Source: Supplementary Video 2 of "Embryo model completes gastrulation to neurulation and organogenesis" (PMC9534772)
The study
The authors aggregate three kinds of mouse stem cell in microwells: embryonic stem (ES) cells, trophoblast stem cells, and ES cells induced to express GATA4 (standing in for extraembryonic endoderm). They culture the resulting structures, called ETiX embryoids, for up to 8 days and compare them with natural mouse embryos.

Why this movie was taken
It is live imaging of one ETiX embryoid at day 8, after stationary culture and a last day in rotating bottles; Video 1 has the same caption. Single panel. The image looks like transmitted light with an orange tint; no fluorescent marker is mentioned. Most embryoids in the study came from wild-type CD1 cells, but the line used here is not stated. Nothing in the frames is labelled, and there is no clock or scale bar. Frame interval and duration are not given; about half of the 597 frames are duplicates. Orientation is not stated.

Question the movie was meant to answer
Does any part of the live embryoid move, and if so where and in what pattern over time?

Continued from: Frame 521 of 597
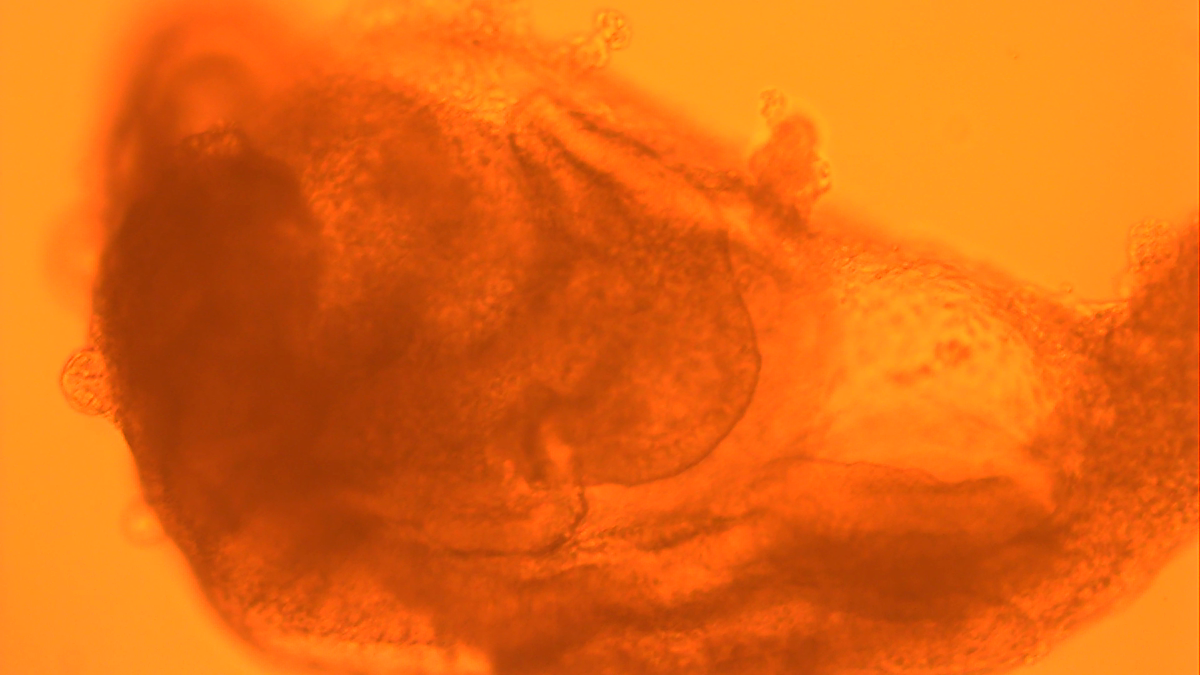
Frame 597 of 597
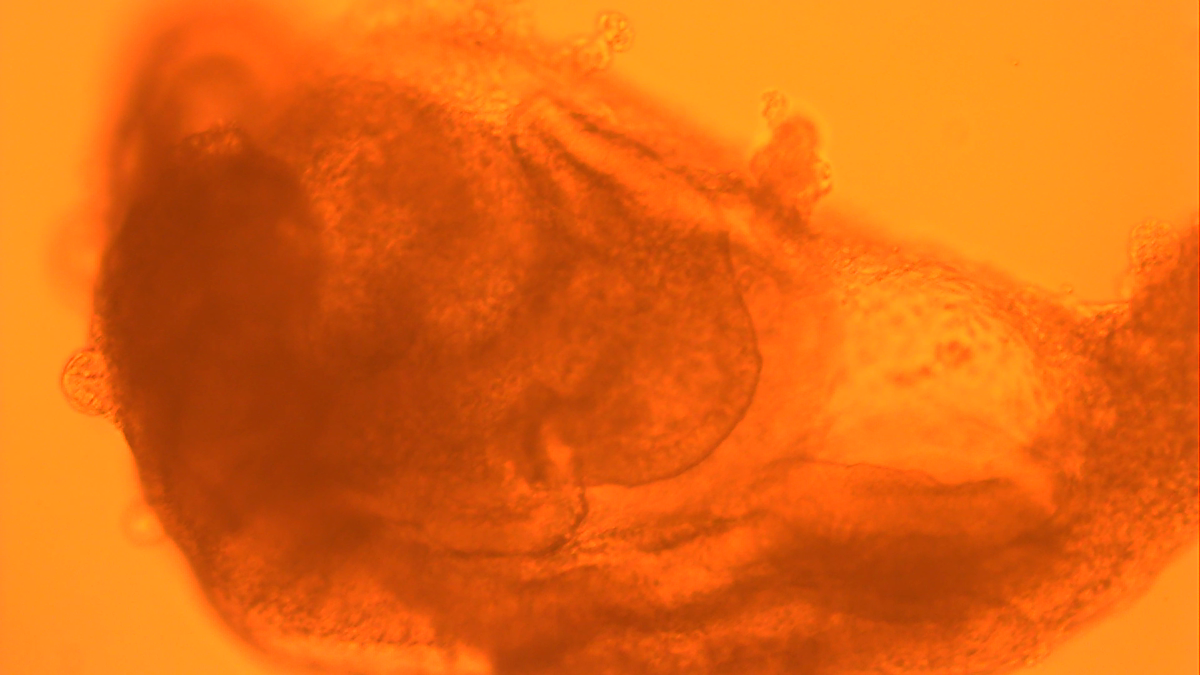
The embryoid's contractile tissue is still beating at the end of the recording, in the same place. The granular tissue beside the dense mass is fully displaced near frames 540, 560 and 581. In the last full beat it is still rising at 579, softens by 583-585 and changes little until about 594. At 597 it is close to its 577 state, so the movie stops as another beat begins. These last cycles take about 20.5 frames against 19.6 at the start, a slowing of roughly 5%, while the size of the excursion is unchanged.

This answers the movie's question: one region moves rhythmically under its own force. It pushes the nearby outer wall and folds outward with each beat, while the smooth-edged lobe and clear space barely respond. Cardiomyocytes are the likely drivers, probably arising from mesoderm made by the ES-cell compartment, as cardiac mesoderm comes from the epiblast in natural embryos. Motion alone can't confirm their identity, chamber structure or pumping. No beat is skipped, which favours one dominant pacemaker or well-coupled cells.

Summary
The ETiX embryoid contains one contractile region, centred on the granular tissue beside the dense mass. It deforms briefly (about 5 frames at half height), returns and rests, about once every 20 frames. The tissue is displaced at frames 1-3, is quiet by 7-15, and is displaced again near 22, 120, 218, 317, 418, 519 and 581. In all there are 30 excursions with none missing, and their size does not fall by frame 597.

Cardiomyocytes are the likely drivers. In early mouse hearts, calcium entering across the cell membrane, through NCX1 and L-type channels, is needed for the first beats, and internal stores become essential only after looping is under way (PMC5059139). Coupled cells then probably shorten together until calcium is cleared. The brief displaced state is probably shortening and the longer quiet state rest, though motion alone can't prove this. The outer wall flanking the dense mass is pushed outward at each beat, by roughly 1% of the granular patch's width, and recoils. Folds beside the patch also move away from it. The smooth-edged lobe and clear space barely respond. Over the whole movie the far side and the outer wall also shift slowly and unevenly, probably by settling or slow turning.

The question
Yes. One internal region of the embryoid moves: the granular tissue beside the dense mass, which carries the nearby outer wall and folds with it. It moves rhythmically and reversibly, with short excursions separated by longer rests. Frames 1, 120 and 418 show the displaced state and 15 the quiet state.

The movie clearly answers where movement occurs and that it is regular. It answers timing only in frames, because the interval is unknown. Cardiac identity is a strong inference. The companion movie's caption names a beating heart, and its moving tissue is also a pale, granular region with brief excursions. Other work reports that day 8 embryoids have beating hearts beneath the head region (PMC9833437). Here no marker, calcium signal or sarcomere is seen, and pumping is not shown.

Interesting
The beat slows slightly but steadily, from about 19.6 to 20.5 frames, while individual cycles stray from that trend by only about 0.2 frame. Confidence in the slowing is high in frames; in real time it assumes a constant frame interval. Cooling or a weakening pacemaker could explain it. Timestamped imaging at controlled temperature, with a calcium reporter, would test it.

Within the granular patch, upper and lower parts peak together to within a fraction of a frame, so no conduction delay can be read. The outer wall reaches its outermost position about 0.7 frame after the patch. That lag fits passive pushing through elastic tissue or fluid, and the outward direction suggests the beating tissue bulges or thickens as it shortens, although filling would look similar. Confidence in the lag is fairly high, but in its cause low. Fast calcium imaging with local ablation would separate these.

A small dark, granular cluster stays on or within the clear, probably fluid-filled space through frame 597, and no stream of cells is visible. It could be a blood-island-like group attached to yolk sac wall, with contraction preceding circulation, or trapped debris. Confidence in its lasting position is fairly high, but in its identity low. Staining for haemoglobin, RUNX1 and endothelial markers would identify it, and tracer beads would test for flow.

